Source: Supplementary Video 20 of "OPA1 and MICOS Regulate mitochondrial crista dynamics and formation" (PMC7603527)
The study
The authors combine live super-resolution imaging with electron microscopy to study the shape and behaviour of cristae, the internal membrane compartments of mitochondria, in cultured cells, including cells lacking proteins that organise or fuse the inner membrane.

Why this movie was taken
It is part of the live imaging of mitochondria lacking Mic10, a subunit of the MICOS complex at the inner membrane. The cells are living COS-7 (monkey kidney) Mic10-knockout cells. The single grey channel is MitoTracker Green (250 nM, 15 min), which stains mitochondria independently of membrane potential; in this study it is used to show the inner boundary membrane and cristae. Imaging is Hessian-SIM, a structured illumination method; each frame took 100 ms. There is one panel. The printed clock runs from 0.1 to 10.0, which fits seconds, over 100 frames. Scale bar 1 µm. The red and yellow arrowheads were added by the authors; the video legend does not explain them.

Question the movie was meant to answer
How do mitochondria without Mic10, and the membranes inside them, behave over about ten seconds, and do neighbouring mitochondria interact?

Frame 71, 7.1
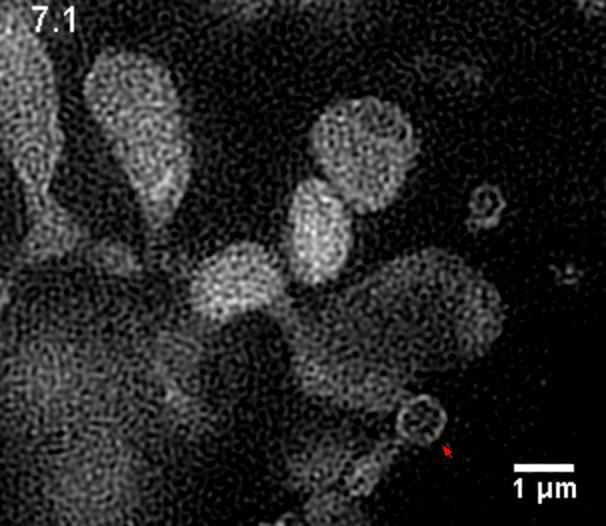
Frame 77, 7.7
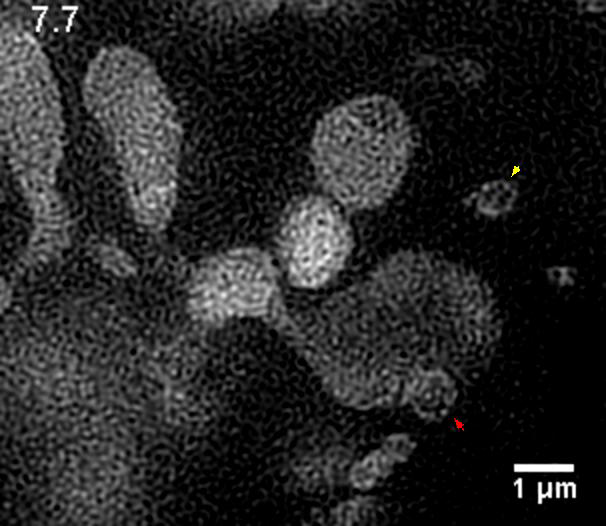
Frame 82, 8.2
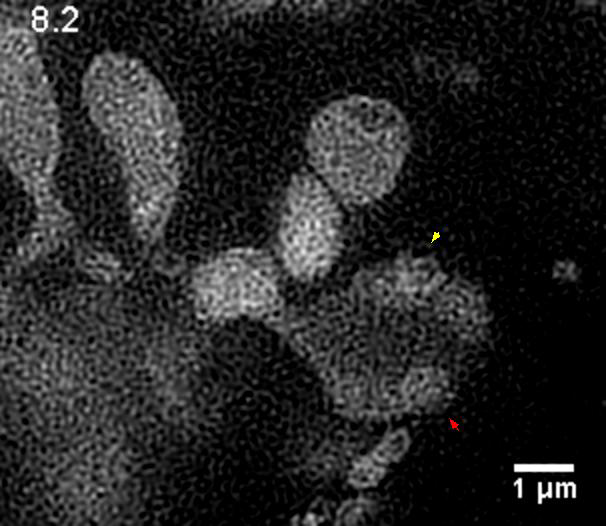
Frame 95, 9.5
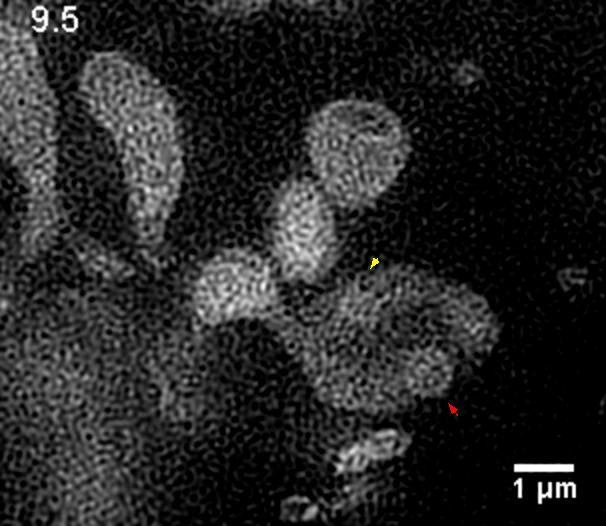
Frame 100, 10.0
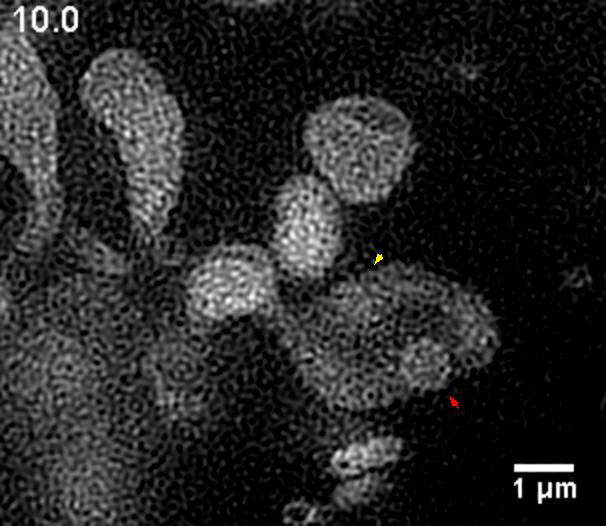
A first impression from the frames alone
Sudden jump of about 2.3 µm in 0.2 s by a free small body, ending on a mitochondrion. Seen: the body drifts slowly for 8 s, is still free at 8.0, and by 8.2 the free ring is gone and a new bright patch lies on the large mitochondrion. The printed times and scale bar give about 11 µm/s. Established: this is more than ten times the 0.3-0.9 µm/s of motor-driven mitochondrial transport cited in the notes. Inference: a stretched tether recoiling, release of cytoskeletal tension, or local flow would fit better than ordinary motor stepping. Ending exactly on the partner suggests a link between the two rather than a random jump.

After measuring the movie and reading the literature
Small mitochondrion's fast hop, and its doubtful speed
In one event, a small round mitochondrion crosses about 2.3 micrometres between three printed frames and ends over its big neighbour, but its image stays too sharp halfway for steady travel at the implied speed, so neither the speed nor the cause is established.

What cannot be tested comes first. The speed needs raw-frame timestamps; the cause needs labelled microtubules, actin or ER. Neither exists in this file, and everything below rests on one event.

The displacement is real. The first reader saw the ring free at 8.0 and a bright patch on the large mitochondrion at 8.2. The frame between shows the intact ring halfway. After 8 s with no step above 0.23 µm, the body moves 1.09 and then 1.27 µm, 2.35 µm in all, and stops. Signal carries over roughly from ring to patch, though later patch values exceed the ring's. A body leaving focus while another appears is therefore unlikely.

The speed is less secure. Each picture combines nine 10 ms exposures, so steady travel at 11 µm/s would cover about 1 µm within one picture. A simulated ring doing so breaks into stripes, and smearing the real ring that far triples its variance along the path. The frame 81 ring is only about 1.8 SD wider than usual, allowing about 0.35 µm, with a more filled centre that hints at some motion. Much of the journey therefore seems to have fallen outside exposures: either the body paused and burst between them twice, or the true interval is longer than 0.1 s. The sister movie used 500 ms, but Methods and Fig. 7D point to 0.1 s here. A further attempt to read the interval from ordinary motion blur had no power. Neighbours do not jump at these steps, so a longer interval would have to apply throughout.

On mechanism, one detail suits stored load: in the preceding half second the ring crept 0.52 µm in the opposite direction (cosine -0.986), its short tail facing the partner. Against this, no thread is visible, the tail pointed elsewhere earlier, and the hop overshoots the old resting place by about 1.9 µm. Landing on the partner is no evidence of a link: 55 of 283 in-field directions (19%) would do the same. One plane cannot separate entry from overlap. Relaxation of unpinned microtubules is known, over far longer times.

The paper pictures this event, midway position included, as a small mitochondrion entering a large one. In the passages read it does not discuss speed. The supplementary legends searched show no further images of it. No comparable hop was found in 0 of 3 other movies, a weak negative.

Verdict: displacement confirmed (1 event); 'faster than motors' unproven; recoil possible, untested; link to the partner unsupported.

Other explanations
1. Elastic or tethered recoil in true 0.1 s frames, as two stop-and-go hops (about 30%). For: creep away then reversal on the same line; tail on the partner-facing side in frames 61-80; abrupt stop. Against: tail points left in frames 1-20; no thread in aligned averages; jump ends about 1.9 µm beyond the earlier resting place; bursts would have to miss the exposures. The pre-movement was noticed afterwards, n=1.
2. Motor or cytoskeletal burst in true 0.1 s frames without a partner tether (about 10%): same exposure problem.
3. Ring left focus and another body appeared (under 5%): against it frame 81 and the rough signal match.
4. Local flow or shift (about 5%): the seven neighbours do not jump.
5. Dropped frames only at 80-82 (about 5%): no coincident jump in neighbours.
'Ending on the partner shows a link' is not supported: 19% of in-field directions would end on it by chance. Entry, contact and overlap in depth cannot be told apart in one plane.

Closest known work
Nearest: PMC7603527 (opened; source). Same event in Fig. 7D with the midway position, read as entry. Left as new: the measured step sizes, the sharpness problem, and the opposite pre-movement.
PMC4790857 (opened, passages): dynein bends microtubules against transient pins whose release lets bends relax. Similar stored load; tens of seconds, microtubules, no mitochondrion hop.
PMC10998583 (opened, one passage): COS-7 mitochondrial tubules extend, break or retract; no such hop in what was read.
PMC7478960 (opened, keyword passages): KIF5B-driven tubules rapidly extend and retract; no comparable speed in what was read.
PMC6125338 (opened, keyword passages): fibroblast vesicle bursts about 0.5-0.7 µm/s, far slower.
PMC10008531 (opened, keyword passages): cytoskeleton and mitochondrial mobility; no such hop in what was read.
Fast peroxisome bursts from microtubule motion are remembered only; searches did not return them.

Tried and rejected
- Splice or gap at 80-82: not seen.
- Swap of bodies: against frame 81.
- Visible thread: only a short tail.
- Directed landing: chance 19%, no support.
- Red-arrow body as a natural blur control: inconclusive. Elongation 1.50 at a 0.33 µm step, but 1.43-1.68 also at small steps beside a neighbour.
- Blur against step size in frames 2-80: no power.
- Landing patch shape, frame 82: 191 px² along the path, 385 across. Not stretched along the path, but wide across it; overlaps the host, so not interpretable.
- Whole-image jump score: its top step (88→89) coincides with an arrowhead move and mask; a screen only.
- A guessed paper id was not available.

